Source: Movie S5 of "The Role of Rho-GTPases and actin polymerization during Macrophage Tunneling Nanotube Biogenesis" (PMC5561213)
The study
The authors use RAW/LR5 mouse macrophages in culture to study tunneling nanotubes (TNTs), long thin membranous tubes that contain actin, run above the substrate and connect two cells. They test which actin-regulating signals are involved in making them.

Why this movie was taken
It is part of the basic description of TNTs in these cells, before any inhibitor or knockdown. Untreated living cells stably express GFP-CAAX, which marks the plasma membrane (green). They were also labelled with the dye DiI (red) for 15 min, washed, plated and cultured overnight. The single merged view shows two cells connected by a TNT. Images were taken with a 60X oil objective at 37 °C, every 10 s for 10 min; no clock is printed. The scale bar has no printed length; it is 5 µm in the related figure montage, but this is not confirmed for the movie file. This is example 1 of two.

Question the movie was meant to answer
What happens over time to the DiI-labelled material in the two cells and in the tube connecting them?

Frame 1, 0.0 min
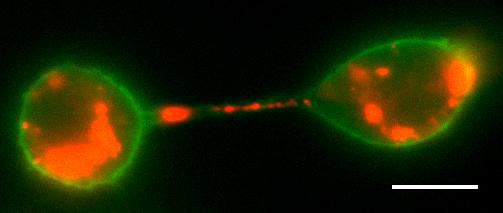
Two macrophages are joined by a tunneling nanotube, a thin membrane extension with an actin core that in other cell types can carry vesicles and organelles between cells. GFP-CAAX, anchored by its lipid tail to the inner face of the plasma membrane, outlines both cells and is only faint along the narrow tube. DiI first inserts into the outer membrane, but after overnight culture much of it has been internalized, so the bright bodies inside the cells are probably endosomes and lysosomes.

One cell is round, with most of its DiI massed on one side of a darker region that is probably the nucleus. The other tapers into the tube, which suggests tension along the connection, and its DiI sits in separate compartments near the cell edge, the largest at the end away from the tube. The tube is already loaded: a large DiI-rich body fills a swelling near the round cell, and small puncta line up from there to the tapered cell. These may be vesicles or labelled membrane of the tube itself.

The experiment asks whether this material moves, which way, and whether it enters a cell. Because both cells carry DiI, color alone cannot reveal the donor; individual bodies must be followed.

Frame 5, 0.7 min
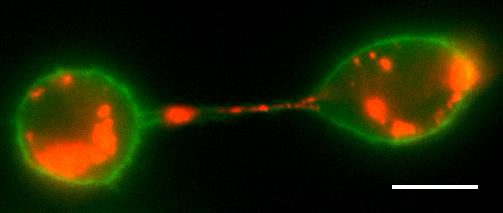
The DiI in the tube creeps toward the tapered cell, and the parts nearest that cell move most. The large body advances about 0.25 µm in 40 s and the two brightest puncta about 0.4 and 0.5 µm (if the bar is 5 µm). The tapered cell's mouth retreats by about 0.2 µm while the round cell's edge stays put, so the tube is lengthening, but its cargo outpaces the mouth. Slow flow of membrane or actin, or transport, therefore probably adds to stretching. The slowness does not rule out motors: in other cells' nanotubes, mitochondria average only about 18 to 28 nm/s (PMC5833423, PMC11011538), a few times faster than this.

At the tapered cell's mouth, the single DiI spot gives way to two short strands that diverge into the cone of the cell. They could be membrane tubules or vesicles starting to enter, or structures coming into focus, so delivery is not shown.

Inside that cell, a diffuse patch on the tube side resolves into two separating puncta, and a small body comes to abut a larger compartment, consistent with endosome sorting or docking. The round cell's small bodies also rearrange, so trafficking is active in both cells.

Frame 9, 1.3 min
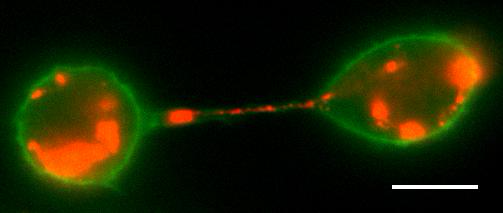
The tube is now being stretched rather than carrying cargo quickly. The tapered cell's mouth eases away by about 0.3 µm (if the bar is 5 µm) while the round cell stays put, and DiI in the tube follows unevenly: the large body and the punctum next to it advance by 0.1 µm or less, while a bright punctum nearer the tapered cell shifts about 0.35 µm. This graded shift, no larger than the mouth's own retreat within error, is what an elongating tube would produce, although slow transport could add to it.

At the mouth, the upper strand condenses into a punctum just inside the cone, separated from another still in the tube, and the lower strand fades to specks. A vesicle may be entering, or a membrane tubule may be beading; neither is shown to join an internal compartment.

In the tapered cell, one small body disappears from view within 10 s and its neighbour dims away over the next 20 s, probably by leaving focus, though fusion with the larger body beside them is possible. A large compartment's tail breaks into smaller bodies, suggesting endosomal fission.

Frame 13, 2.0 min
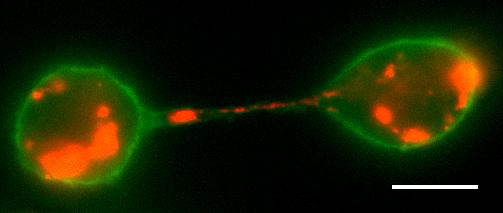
The DiI in the tube keeps creeping toward the tapered cell, at about the pace at which the tube lengthens. The large body and the two brightest puncta advance by about 0.15 to 0.25 µm in 40 s (if the bar is 5 µm), while the tapered cell's mouth retreats by a similar 0.2 µm and the round cell stays put. Stretching can therefore still explain most of the movement; slow flow of the tube membrane or its actin core, or slow transport, could contribute but cannot be separated from it here. The large body lengthens slightly but stays near the round cell. At the mouth, the punctum just inside the cone draws out into a short strand again without moving deeper, so delivery is still not shown.

In the tapered cell, the beads nearest the largest compartment become a continuous tail on it, while a lower cluster stays apart. This weakens the earlier fission reading: these are probably dynamic endosomal tubules that bead and reconnect. Small bodies beside the oval compartment end up between it and its neighbour, possibly passing between them. In the round cell, the DiI mass narrows into two lobes, consistent with clustered endosomes and lysosomes rearranging.

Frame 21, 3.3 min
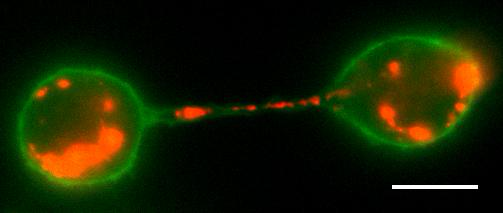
The whole train of DiI in the tube is now moving toward the tapered cell, including the large body that had lagged. That body advances about 0.5 µm and the nearest small punctum about 0.7 µm in 80 s (if the bar is 5 µm), near 6 to 9 nm/s. The round cell hardly moves and the tapered cell's mouth retreats by only about 0.25 µm, so stretching alone cannot explain the movement, least of all for the large body so close to the round cell. A shared, slow advance suggests flow of the tube's membrane or actin core, or slow transport. The large body also lengthens to a point at its leading end, as a soft compartment would if drawn into a narrow tube.

At the mouth, a bright punctum gathers just outside while a faint strand reaches deeper into the cone than before. This is the best hint of entry so far, though no DiI visibly joins an internal compartment.

Inside the tapered cell, the oval compartment extends a beaded tail toward its neighbour, and the largest compartment's tail narrows to a neck ending in a bead, consistent with continuing endosomal tubulation; neither separation nor fusion is clear.

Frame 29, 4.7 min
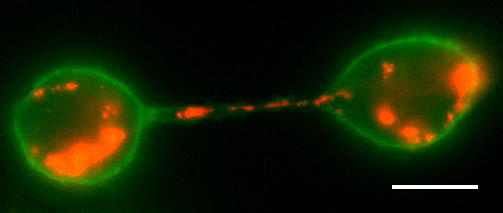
The tube's DiI train has stalled, so the steady one-way flow suggested earlier now looks intermittent. The large body slips back, then returns close to its starting place, while the puncta ahead settle about 0.1 to 0.2 µm back toward the round cell (if the bar is 5 µm). The mouth behaves differently: DiI forms a nearly continuous thread from tube into cone by 3.8 min, then beads into separate puncta on both sides. This strengthens the case for a membrane tubule or a file of vesicles crossing the mouth, but the puncta inside go no deeper, so delivery is still unproven.

In the tapered cell, the oval compartment's tail joins the neighbouring compartment's edge, leaving the oval rounded; that neighbour then breaks into larger and smaller bodies. Membrane exchange followed by fission is plausible, though overlap remains possible. The round cell's main cluster briefly cleaves into two and closes up again, while beads bridge two peripheral bodies, consistent with endosomal tubulation and lysosome clustering.

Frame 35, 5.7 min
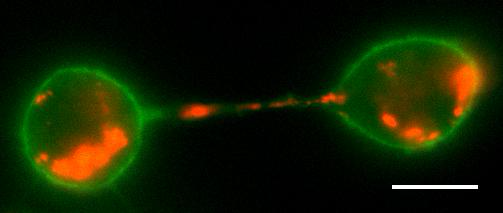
DiI is now gathering at the tapered cell's mouth. The last puncta of the tube and those just inside the cone draw together into one compact cluster from 5.3 min. DiI there rises by about a quarter since 4.7 min, although bleaching dims the dye in both cells, so material probably joins from the tube. The cluster's inner end meanwhile retreats by about 0.3 µm (if the bar is 5 µm), so this is accumulation at the mouth rather than entry: vesicles collecting there and a membrane tubule shortening are both plausible.

The DiI train restarts toward the tapered cell, supporting intermittent movement. The large body slips partly back after 5.2 min and nets about 0.25 µm, as its small trailing bead blends into a smoother oval; the nearest punctum gains about 0.35 µm. The cells also change shape: the round cell draws in the side away from the tube by about 0.4 µm while its tube end stays put, and the tapered cell's cone becomes blunter. Cortical contraction or altered adhesion could do this, partly mimicked by a focus shift.

In the round cell, the brightest upper-edge body vanishes between 4.8 and 5.0 min and the puncta near the tube fade, most likely moving out of focus. The largest compartment's tail in the tapered cell shortens to a terminal bead, consistent with tubule retraction.

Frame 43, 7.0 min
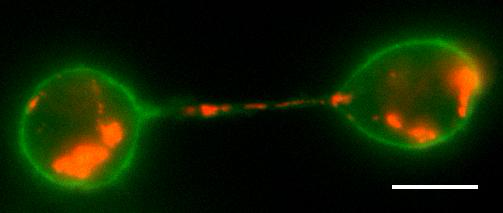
The tube's DiI advances again, but the train is no longer moving as a unit. The large body's bright core moves about 0.5 to 0.7 µm toward the tapered cell (if the bar is 5 µm), while the puncta ahead gain about 0.3 µm, roughly as much as the tapered cell's mouth retreats. The body also breaks into a dim trailing bead, the core and a small leading bead. Vesicles spreading out of a cluster, or a membrane compartment beading under tension, would do this; uniform flow would not.

At the mouth, the cluster branches and then compacts about 0.4 µm farther along, but the mouth itself withdraws by about 0.3 µm, so its position in the opening hardly changes. The small punctum now beside the oval compartment cannot be traced to it, so delivery remains unproven.

In the round cell, the main DiI mass divides by 6.2 min and this time stays divided, while a beaded strand sharpens above the smaller lobe, consistent with an endosomal tubule or vesicles along a microtubule. In the tapered cell, the largest compartment's tail lengthens again, and two bodies near the cortex draw into one, by docking, fusion or overlap.

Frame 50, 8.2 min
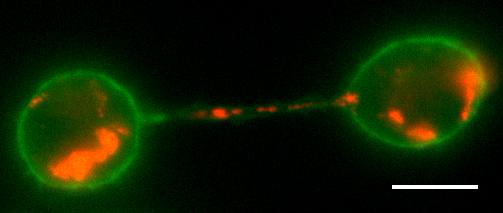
The tapered cell is rounding up, and the DiI train moves toward it faster than the tube lengthens. The cone retracts by roughly 0.3 to 0.5 µm (if the bar is 5 µm) while the round cell's tube side hardly moves. The train advances as a unit: the large body's core, its leading bead and the puncta ahead all gain about 0.65 µm with little change in spacing, more than the mouth retreats. Pulling on the far end could lengthen the tube, but the large body's full share of the movement needs more than uniform stretching. The round cell's GFP-CAAX-lined funnel thins, perhaps as membrane is drawn into the tube.

The mouth cluster shifts by about 0.4 µm, nearly matched by the mouth's own retreat. It still straddles the opening, so this is not clear net entry.

In the round cell, the two DiI lobes reconnect by 7.8 min, so their division was not lasting. A small body sharpens beside the upper lobe from 7.7 min and lies nearer the tube-side cortex by 8.2 min. It may be a budding endosome or one coming into focus; it does not enter the tube.

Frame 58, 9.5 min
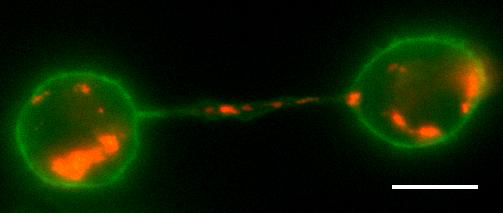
The tube keeps lengthening as the tapered cell finishes rounding and its mouth retreats another 0.3 µm or so (if the bar is 5 µm), and its DiI again advances farther than that. The large body moves about 0.4 to 0.5 µm and the beads ahead up to 0.6 µm, so stretching alone is insufficient; slow membrane or actin flow, or transport, probably adds to it. Beside this cargo, GFP-CAAX membrane bows out into a loop that is largest from about 8.7 to 9.2 min and has largely flattened by 9.5 min. Slack membrane drawn taut, or a second strand separating from and rejoining the tube, could do this.

At the mouth, the cluster's outer arm draws in, leaving a compact body at the cortex. This is the strongest hint of uptake yet, but the body goes no deeper. DiI disappears from the stretch of tube behind it, but the tube's GFP-CAAX fades there too, so this is not proof that the body has detached.

Inside the tapered cell, a DiI bridge links the oval compartment to its neighbour from 8.7 min, consistent with endosomal tubulation. A small body moves inward about 0.6 µm after 9.0 min, suggesting motor-driven transport; a faint spot already lay there at 8.2 min, so it need not have come from the tube.

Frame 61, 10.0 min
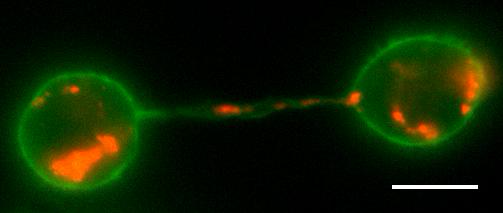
The tube's cargo pauses as the movie ends. The large DiI body holds its place and absorbs or overlaps its trailing bead, while the puncta ahead gain about 0.2 µm (if the bar is 5 µm). The GFP-CAAX membrane beside them no longer bows out but still runs as a separate faint line along the tube. Behind the body at the mouth, a thin DiI thread becomes visible again together with the tube's own GFP-CAAX, so the previous gap probably was not a break. The body stays at the cortex and may still be continuous with the tube, which weakens the hint of uptake.

In the tapered cell, the bridge between the two linked compartments breaks by 9.8 min, leaving a stub on one, which then becomes two-lobed. This suggests endosomal tubule scission, though continuity was never proven. In the round cell, an upper body moves about 0.6 µm along the cortex, away from the tube, probably by motor transport.

Over 10 min, DiI material advanced slowly and intermittently toward the tapered cell, partly with tube stretching, and collected at that cell's mouth, where DiI more than doubled despite bleaching. Transfer into an internal compartment was not demonstrated.

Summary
A tunneling nanotube joins two macrophages as a thin extension of plasma membrane, known to contain actin. GFP-CAAX outlines both cells and faintly lines the tube. DiI marks membrane in the tube and bodies in both cells, probably endosomes and lysosomes. At 0.0 min the tube already holds a large DiI body near the round cell, with a row of puncta ahead of it.

The DiI train moves toward the tapered cell in bouts: it creeps forward until 3.3 min, stalls by 4.7 min, restarts weakly, then advances most from about 6.5 to 9.5 min. The large body gains about 3 µm overall (if the bar is 5 µm), near 5 nm/s. Meanwhile the tapered cell rounds up and its mouth retreats by about 2 µm, lengthening the tube by a little over 2 µm. Cargo therefore ends only about 1 µm closer to the mouth. From 5.3 min, puncta gather there into one cluster that keeps gaining DiI relative to the bleaching dye elsewhere. Inside both cells, DiI compartments extend tubules, bead, join and separate, consistent with active endosomal sorting. The connection persists to 10.0 min.

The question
The movie answers this partly. DiI material in the tube clearly moves, intermittently, away from the round cell and toward the tapered cell (compare 0.0, 4.7, 8.2 and 10.0 min). It outruns the retreating mouth by about 1 µm, and the leading puncta collect there: strands reach into the cone at 2.0 and 4.7 min, a cluster forms at 5.3 min, and a compact body sits at the cortex at 10.0 min. DiI at the mouth more than doubles although bleaching leaves only about 40% of the total, so tube material probably accumulates there. None is followed into an internal compartment, and no body is seen leaving the round cell for the tube. Compartments inside both cells rearrange. Because both cells carry DiI, and bodies leave focus, transfer and donor remain unproven. In the authors' second example, too, the tube's DiI draws up into a compact body at one cell's edge and stays there.

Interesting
1. The tube seems to lengthen mainly at the round cell's end. The DiI-poor stretch there grows by about 3 µm from 0.0 to 10.0 min, while the large body and the main puncta keep their spacing to within about 0.3 µm, and the GFP-CAAX funnel thins. Uniform stretching would spread the cargo and leave the large body closer to the round cell. Membrane may be drawn from that cell; moderately sure. Test: photobleach marks along GFP-CAAX and labelled actin.

2. DiI collects at the tapered cell's mouth without moving deeper, even at 10.0 min. The cortex could hinder entry, or this could be a fold of surface membrane; low confidence. Test: photoconvert a lysosomal marker expressed only in the round cell and image in 3D, with and without actin disruption.

3. GFP-CAAX membrane bows into a loop beside the cargo from about 8.2 min, is largest near 9.0 min, and flattens by 9.5 to 10.0 min. The tube may contain two strands or slack membrane; the loop is clear, its structure uncertain. Test: super-resolution or correlative electron microscopy.

